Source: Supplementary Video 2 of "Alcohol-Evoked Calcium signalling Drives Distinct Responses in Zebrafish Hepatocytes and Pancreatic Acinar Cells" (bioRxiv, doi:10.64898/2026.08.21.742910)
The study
The authors expose larval zebrafish to ethanol for a short period and compare what happens in liver hepatocytes and in pancreatic acinar cells (the enzyme-secreting cells of the exocrine pancreas), with a focus on calcium signalling.

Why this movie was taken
It is the ethanol-treated member of a pair; Supplementary Video 1 is the untreated control. It shows the exocrine pancreas of a living, immobilised 6 days post-fertilisation Tg(ela3l:GCaMP6s) larva exposed to 2% ethanol for 16-18 h before imaging. The ela3l promoter drives the calcium sensor GCaMP6s in acinar cells (green, brighter when calcium rises). Single panel, confocal time-lapse. The printed clock (mm:ss) runs from 00:00 to 12:15 over 50 frames, about 15 s per frame; the methods instead state z-stacks every 45 s, shown as maximum-intensity projections, so the exact acquisition is unsure. The scale bar is unlabelled; the matching figure gives 50 µm. The paper does not label the individual structures in the frame, and not all green signal need come from acinar cells.

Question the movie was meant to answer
Does GCaMP6s signal in acinar cells change over time after ethanol exposure and, if so, in which cells and with what timing relative to one another?

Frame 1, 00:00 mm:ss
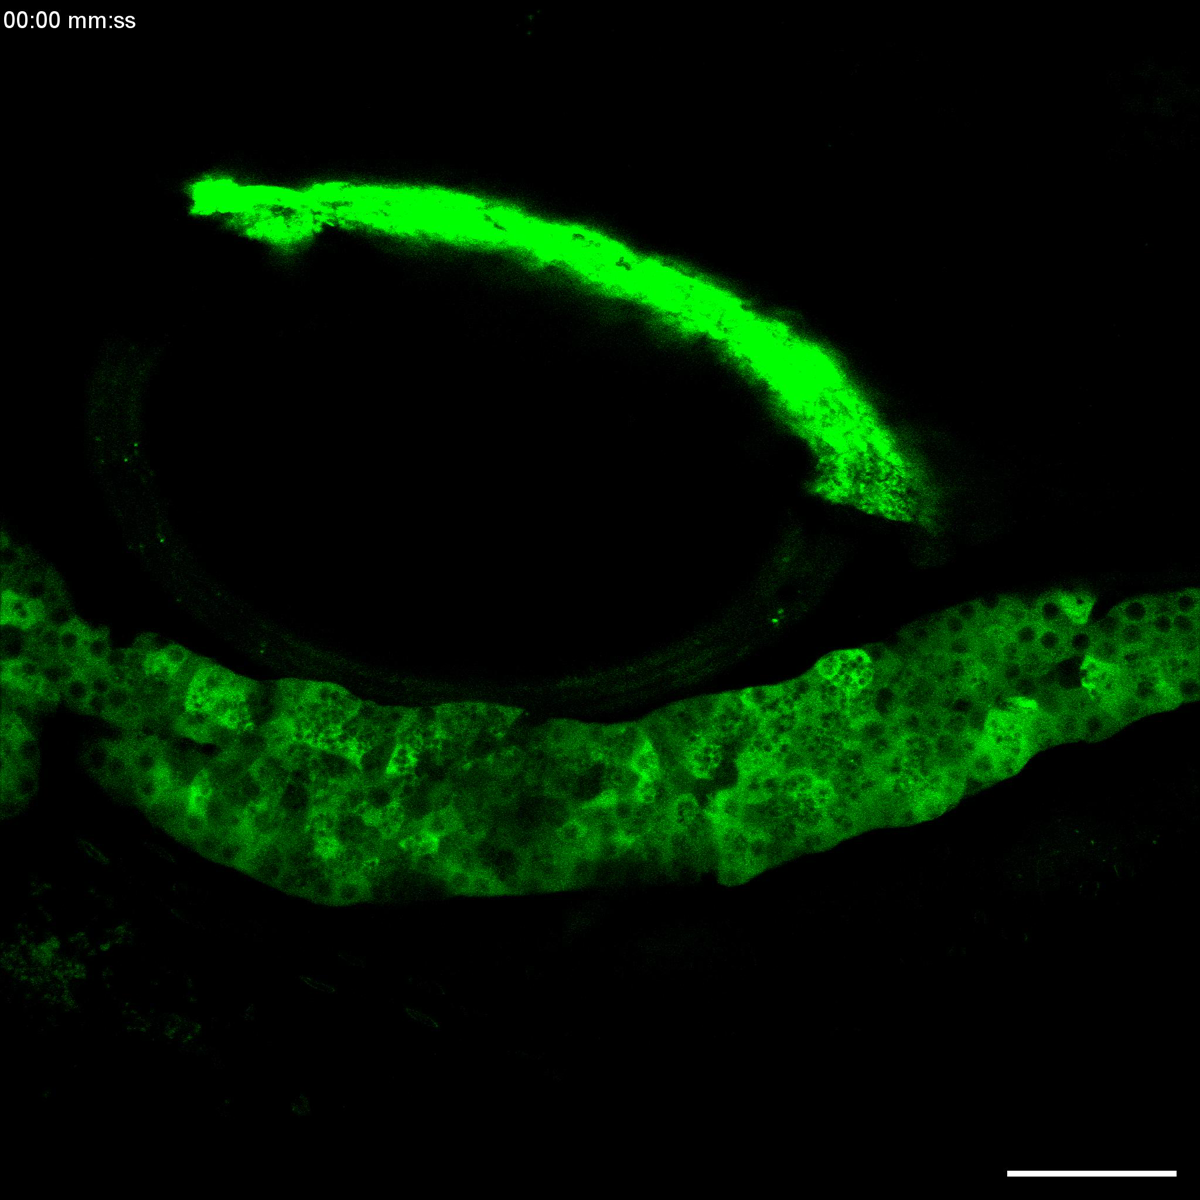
The exocrine pancreas here is a continuous sheet of acinar cells, each expressing cytosolic GCaMP6s. The sensor leaves larger round voids, most likely nuclei, while clusters of much smaller dark spheres in many cells are probably zymogen granules storing digestive proenzymes, although ethanol-induced vacuoles could look similar. In acinar cells generally, acetylcholine or cholecystokinin drives IP3 production, the ER releases calcium in brief, often apical oscillations, and granules fuse with the lumen; pumps then restore resting calcium, and gap junctions can couple neighbours. In mammals, ethanol and its fatty acid ethyl esters can turn these pulses into sustained, damaging rises. The movie asks whether, after 16-18 h in ethanol, acinar cells fire, and whether they do so singly or together.

At this moment the tissue is intact but uneven: most cells hold moderate signal, while scattered single cells and small groups, including a granule-packed cell at the edge facing the dark cavity, stand out sharply from their neighbours. Those cells may have higher calcium, but one frame cannot separate that from more sensor or less granule-filled cytoplasm; only change over time can. The dark oval is probably the swim bladder, and the saturated arc along it lacks acinar architecture, so I suspect pigment-cell reflection or autofluorescence rather than calcium.

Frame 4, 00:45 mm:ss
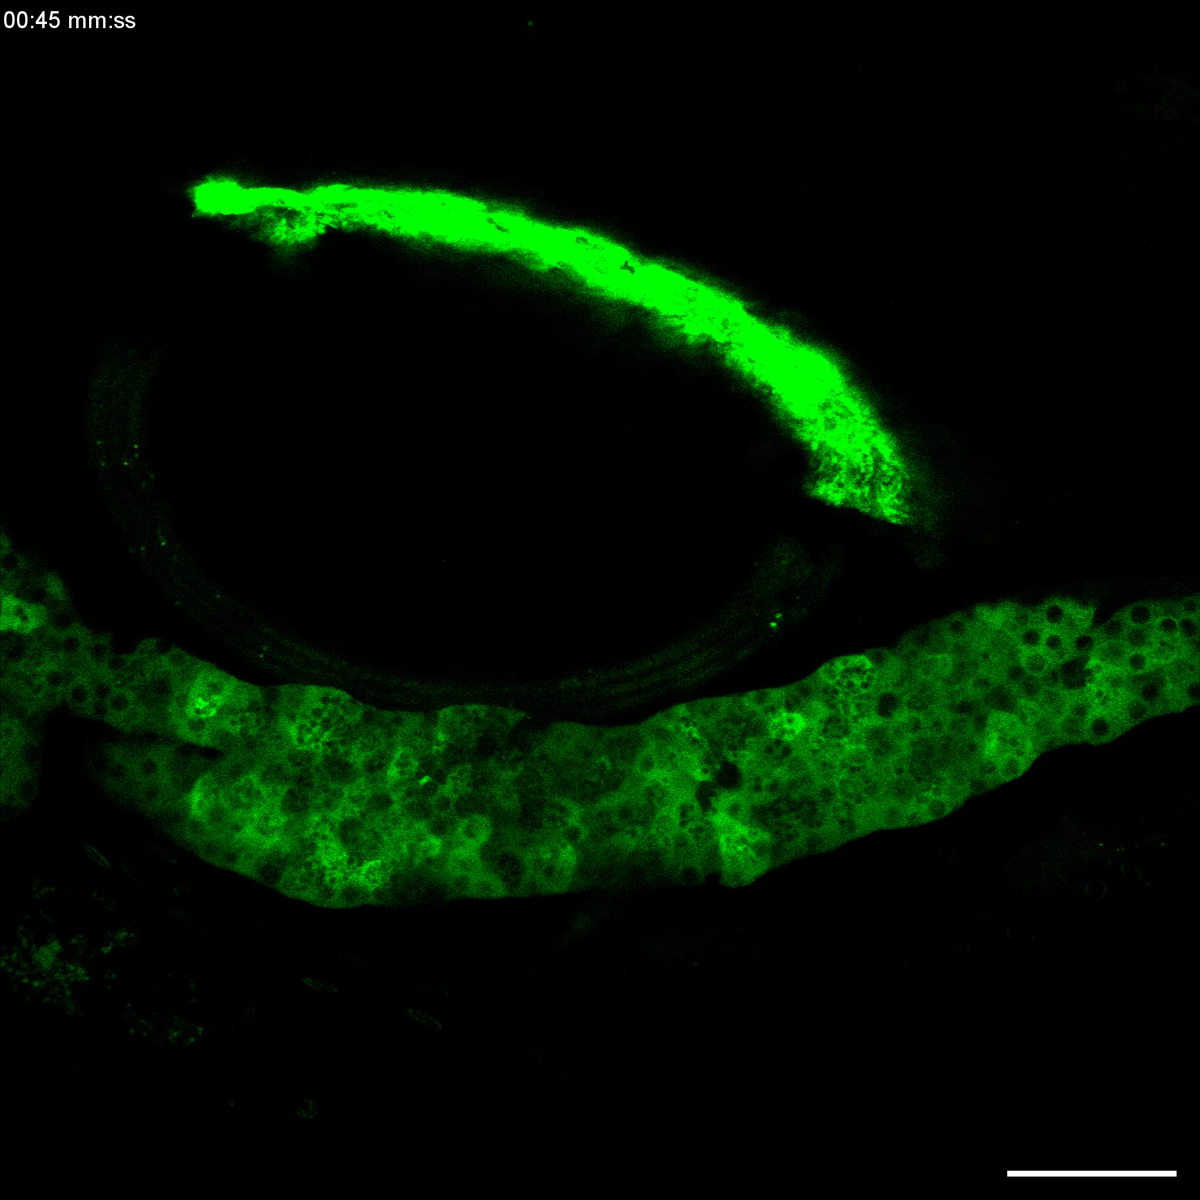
Acinar cells are firing individually and in small groups, each rising and falling on its own schedule, so much of the opening patchiness reflected calcium rather than fixed differences in sensor level. The granule-packed cell facing the cavity had already dimmed one frame later, yet its dark spheres remain, so its calcium fell without visible mass degranulation. As it faded, cells bordering the dark gap in the tissue brightened around their nuclei, followed by a cluster beside the gap that had shrunk to a small bright patch by 00:45. A group on the outer margin stayed high for about three frames before weakening.

These are probably IP3-driven releases from the ER, cleared by SERCA and plasma-membrane pumps. The neighbouring clusters could reflect gap-junction coupling or shared input, but no wave crosses the tissue. Slight tissue shift may alter some cells' signal, and sampling is too sparse to time single spikes. The saturated arc holds steady, supporting a non-calcium source.

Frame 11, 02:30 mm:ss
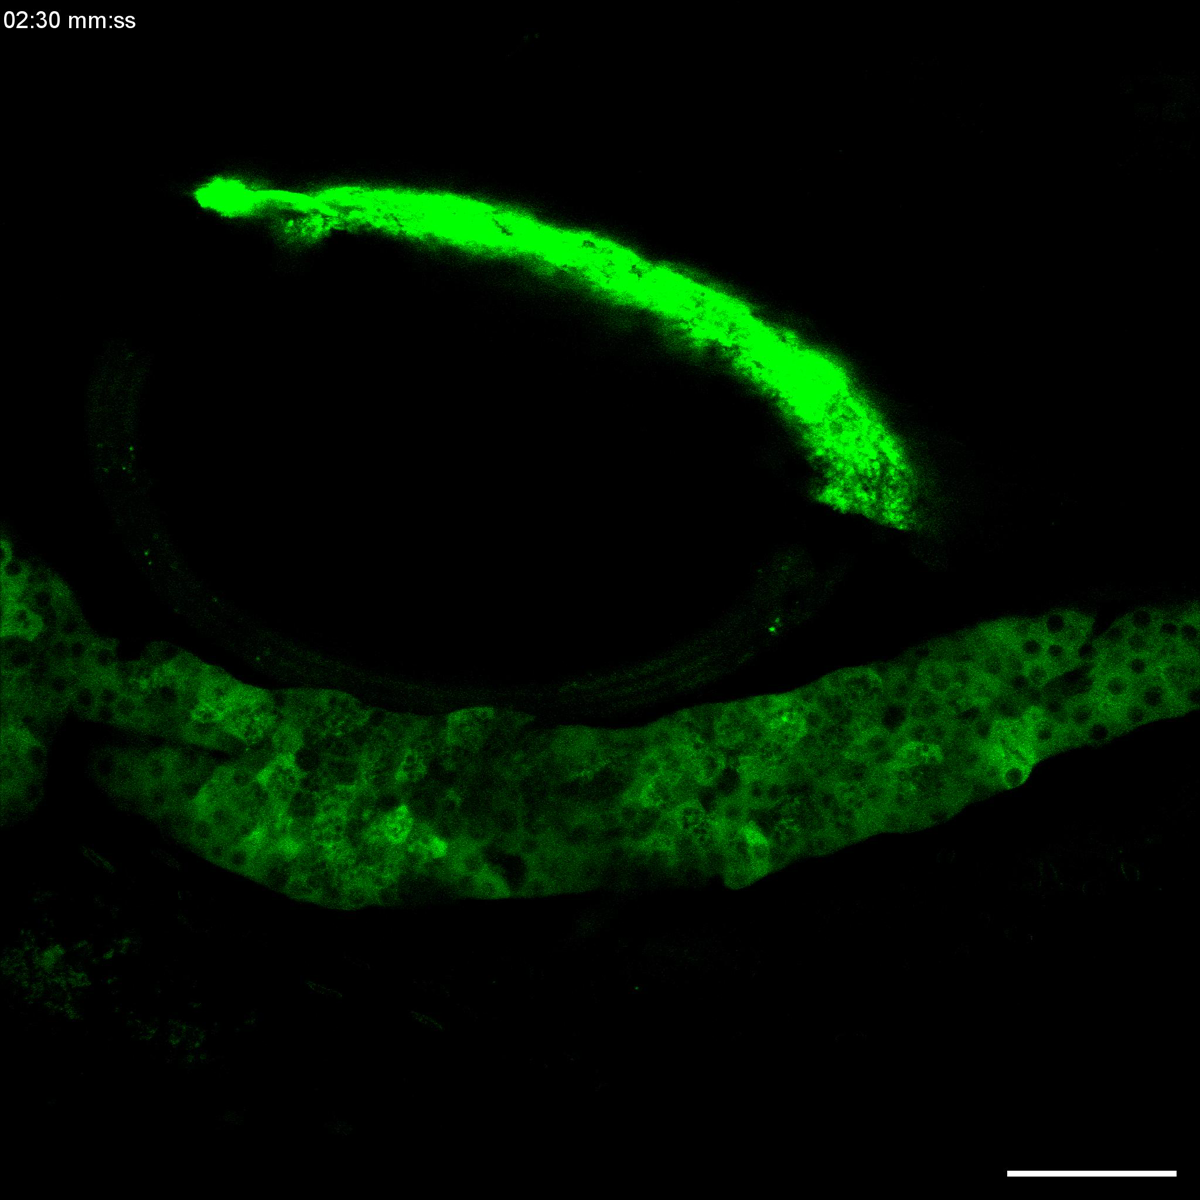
Individual acinar cells are now firing repeatedly, so the activity looks like asynchronous oscillation rather than one-off spikes or a sustained tissue-wide calcium rise. The granule-packed cells beside the cavity brighten again at about 01:15, fall within a frame, and partly recover near 02:00. The outer-margin group is high from 01:00 to 01:30, with its brightest part moving among neighbouring cells, then weakens and rises again by 02:30, when signal rings a nucleus at the edge. Meanwhile other cells, some far along the tissue, flare on separate schedules.

The fast return toward baseline suggests that these cells can still clear calcium and refill their stores, probably through SERCA and store-operated entry, despite ethanol. The shifting hot spot could be local gap-junction spread or independent neighbours firing in turn; no wave leaves the group. Granule-like spheres persist through repeated rises, so no bulk secretion is visible. Voids such as the dark gap change size, indicating slight focus drift, so small brightness changes are unreliable.

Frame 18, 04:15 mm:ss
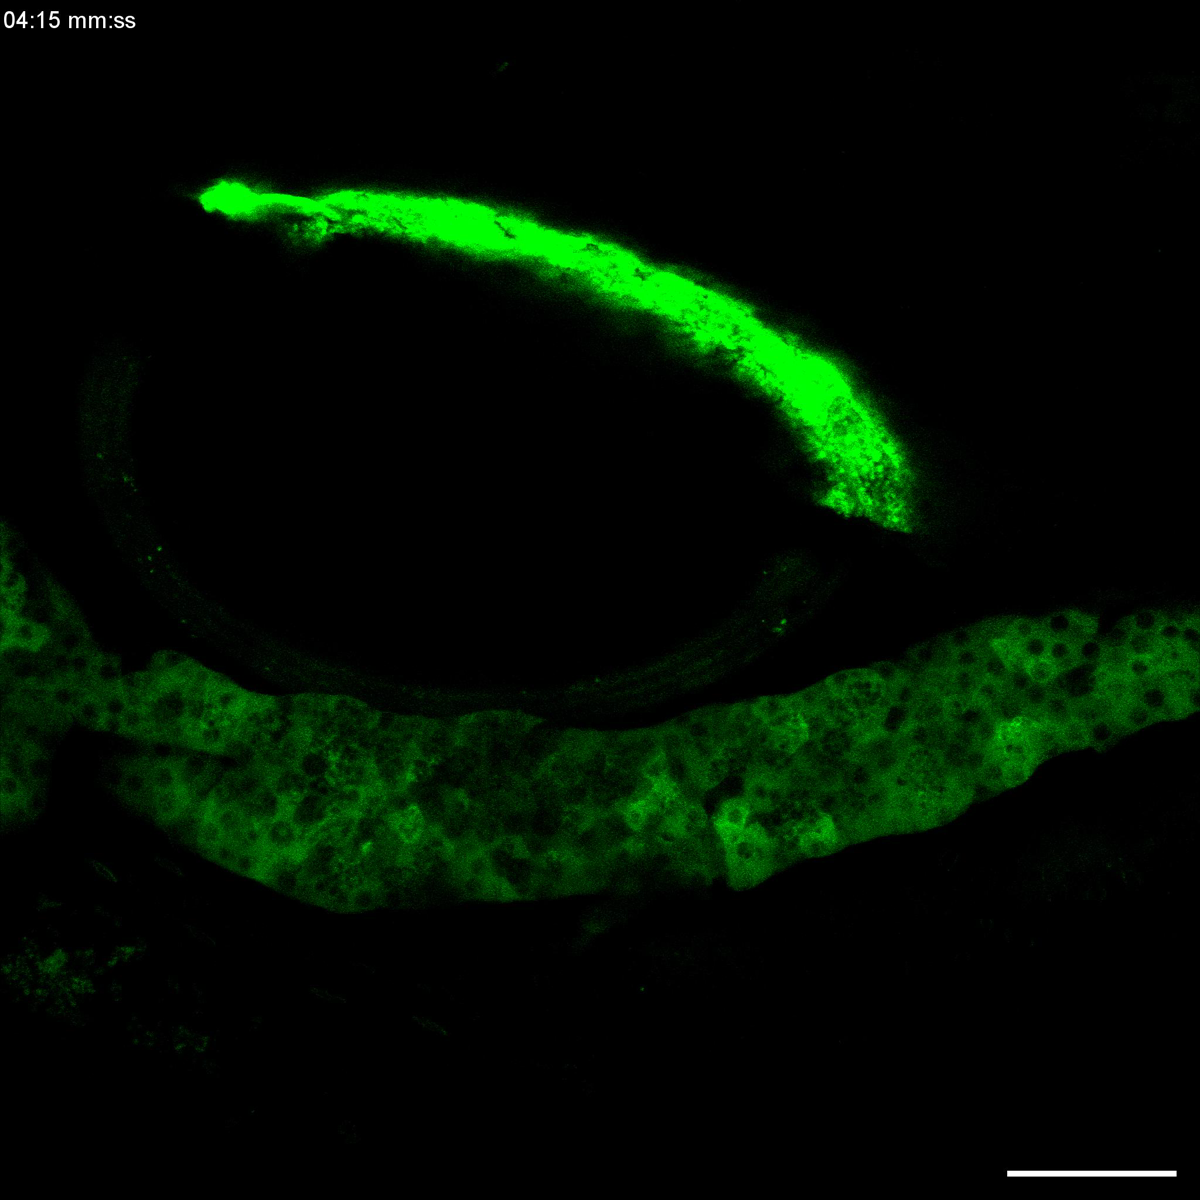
Acinar cells keep firing out of step, and their rises now clearly differ in length. The outer-margin group gives its strongest and longest response so far: it peaks at 03:00 at about 2.8 times the typical tissue signal, stays near 2.5 times through 03:45 and drops to about 1.5 by 04:00. The granule-packed cell facing the cavity brightens again at 02:45-03:00 and recovers by 03:15. One cell beside the lower dark gap flares at 02:45, keeps over half of its rise at 03:00 and is near its earlier level by 03:15, while a granule-packed cell deeper in the tissue stays bright from 02:45 to 03:30. The fast return I described earlier therefore does not hold for every cell. The longer signals could be continued IP3-driven release with calcium entry, slower clearance, or several spikes merged by sparse sampling; ethanol slowing the pumps is possible, but this movie alone cannot show it.

Near the outer-margin notch, a small patch lights at 03:15 and grows through 04:00; by 04:15 several neighbours ring their nuclei, and a separate group across a narrow cleft is bright too. In mouse pancreas slices, oscillations are well synchronised within an acinus but not between acini [PMC9165796], so gap-junction spread inside one acinus is plausible here, though a shared stimulus or tissue shift could contribute. No wave crosses the tissue, and granule-like spheres persist.

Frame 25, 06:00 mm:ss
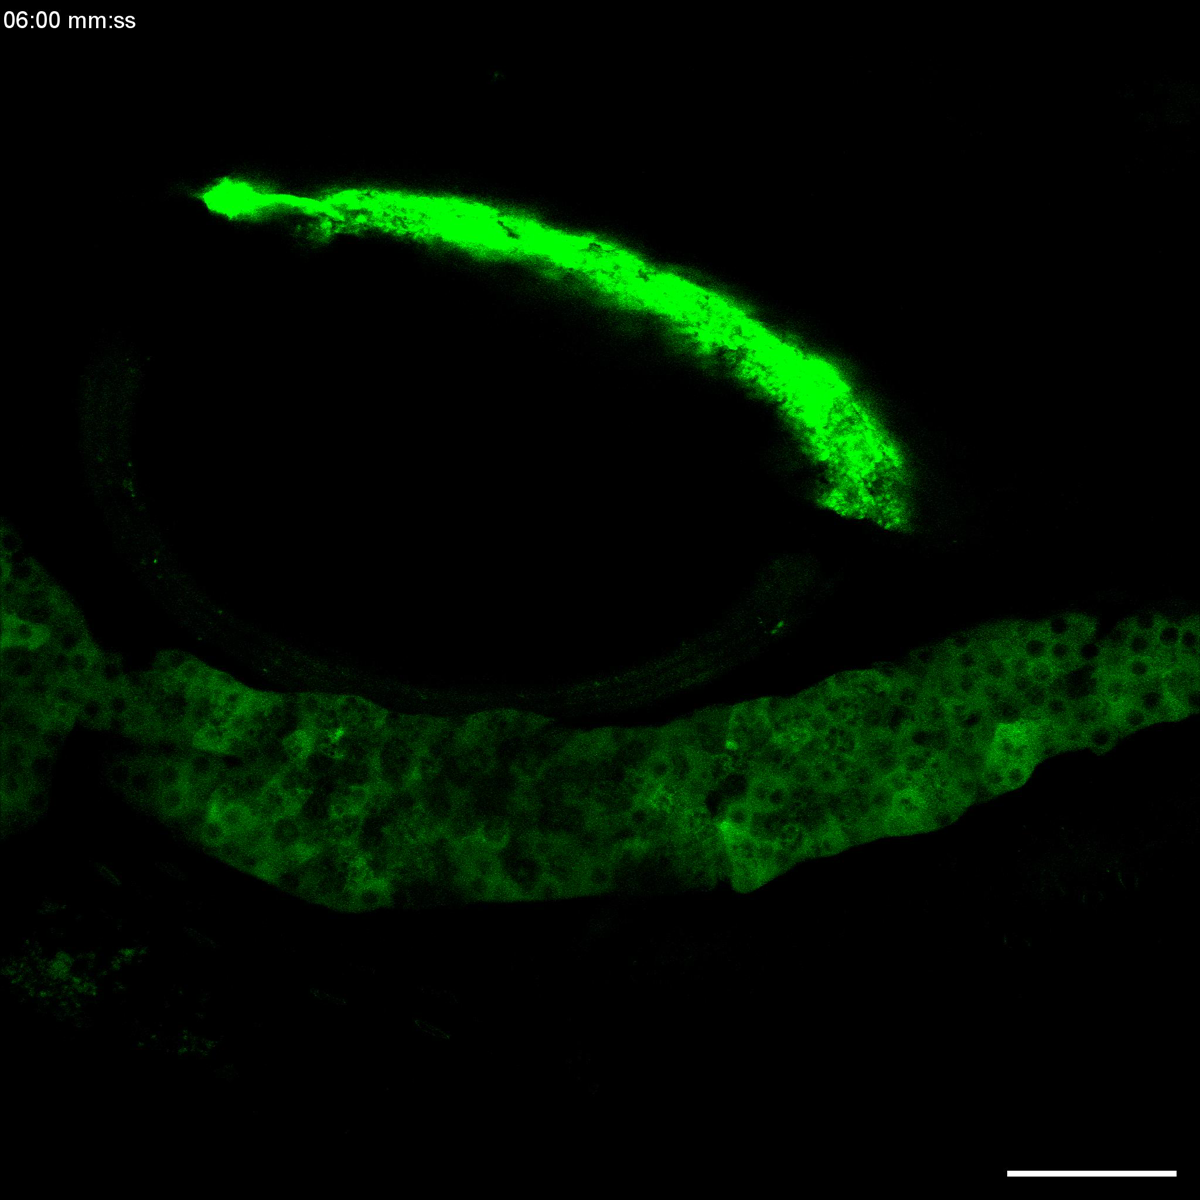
Acinar cells are still firing out of step, with no sign of synchrony or a lasting tissue-wide rise; instead the typical tissue signal has fallen by about a third since the start, probably through bleaching and focus. The cells around the outer-margin notch and the group across the cleft dim together by 04:30. The cleft also becomes indistinct then, so a focus shift probably contributed, and my case for gap-junction spread there is weaker. The outer-margin group rises again by 04:45, peaks at 05:00 at nearly three times the typical signal, is still high at 05:30, fades at 05:45 and is moderately bright at 06:00. Acinar cells are not electrically excitable [PMC6046068], so this repeat more likely reflects continuing agonist or nerve input, or spontaneous IP3-driven oscillation, with stores that refill. A cell beside the dark gap lights as a ring at 05:45 and is dim by 06:00, another brief, single-cell rise.

Some signals are now smaller than a cell, such as the spots among granule-like spheres at 04:45 and beside the gap at 06:00. They could be apical, IP3-driven calcium release near the secretory pole, but polarity is not marked, and bright debris or thin cytoplasm between granules remains possible. The spheres persist, so bulk secretion is still not evident.

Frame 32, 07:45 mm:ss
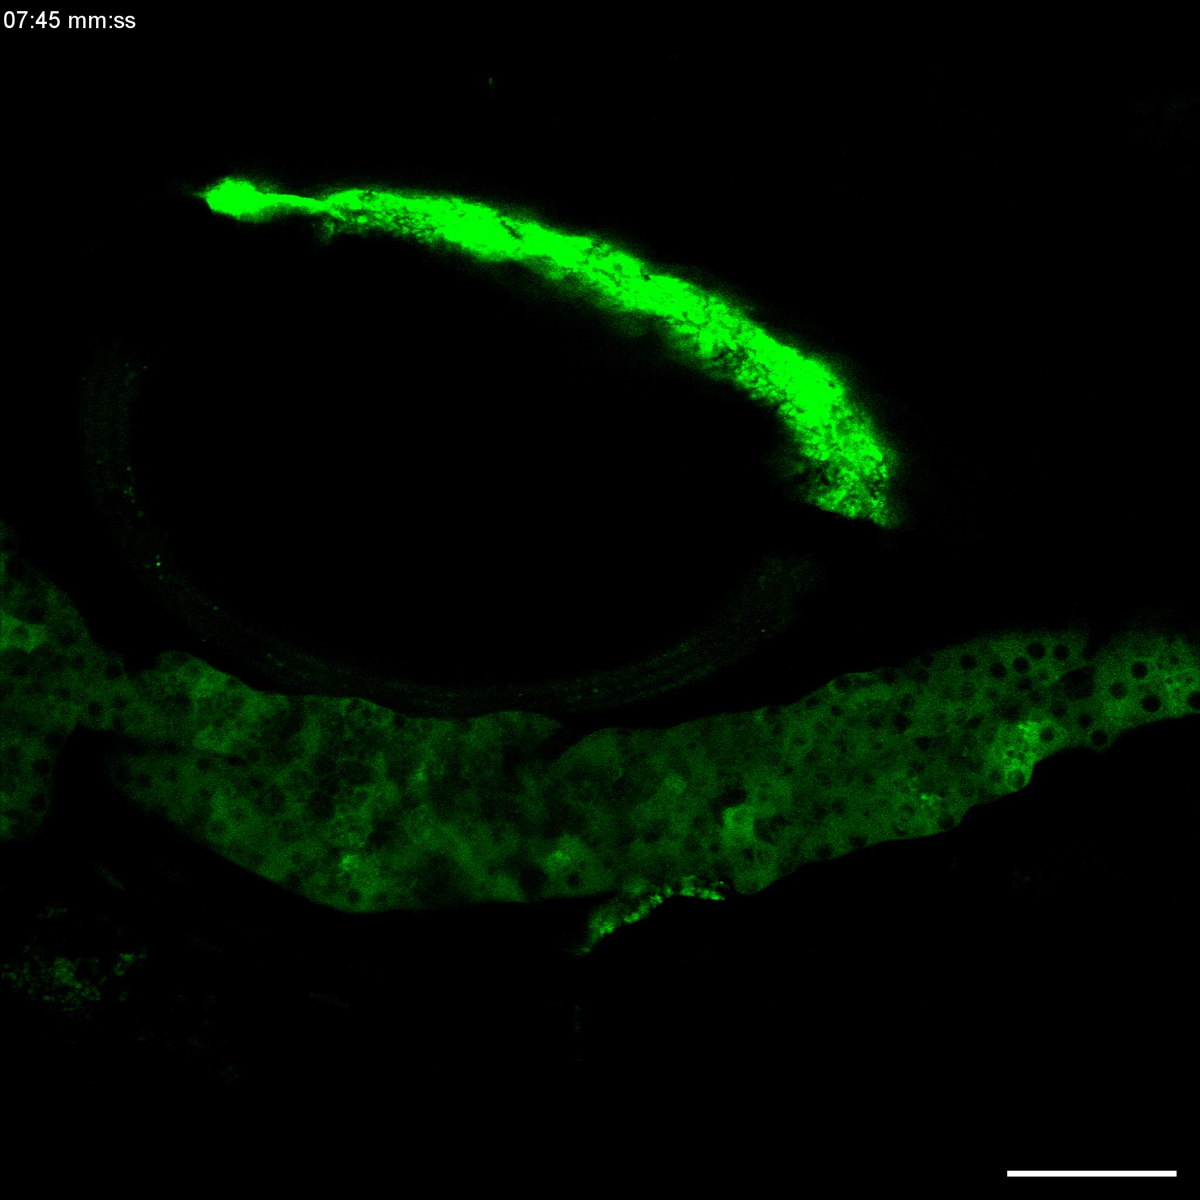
Acinar cells keep firing locally and out of step, but rises become sparse from 07:00 to 07:30, with at most two clear ones per frame against four or more in every earlier frame. The outer-margin group fades after 06:00, partly recovers at 06:45, is weak by 07:15-07:30, then flares sharply by 07:45, another repeat from the same group. A neighbour along that margin brightens around 07:00-07:15, drops by 07:30 and is bright again at 07:45 together with the group; shared input could explain that coincidence, but no wave is seen joining them. Beside the dark gap, one cell rings its nucleus at 06:30, and signal there stays raised to 07:45. This could be prolonged IP3-driven release with calcium entry, unresolved repeated spikes, or fixed differences in sensor level.

Much of the granule-packed texture has given way to smoother cytoplasm, but the cavity-facing outline and visible nuclei changed too, so the focal plane probably shifted; I would not read this as degranulation, and the shift may also hide some calcium rises. The small spots near the cavity-facing side, bright through 06:30, also fade by 07:00, and focus may contribute. The beaded strand that appears outside the outer margin at 07:45 lacks acinar architecture and is probably a non-acinar structure or autofluorescent material entering the plane.

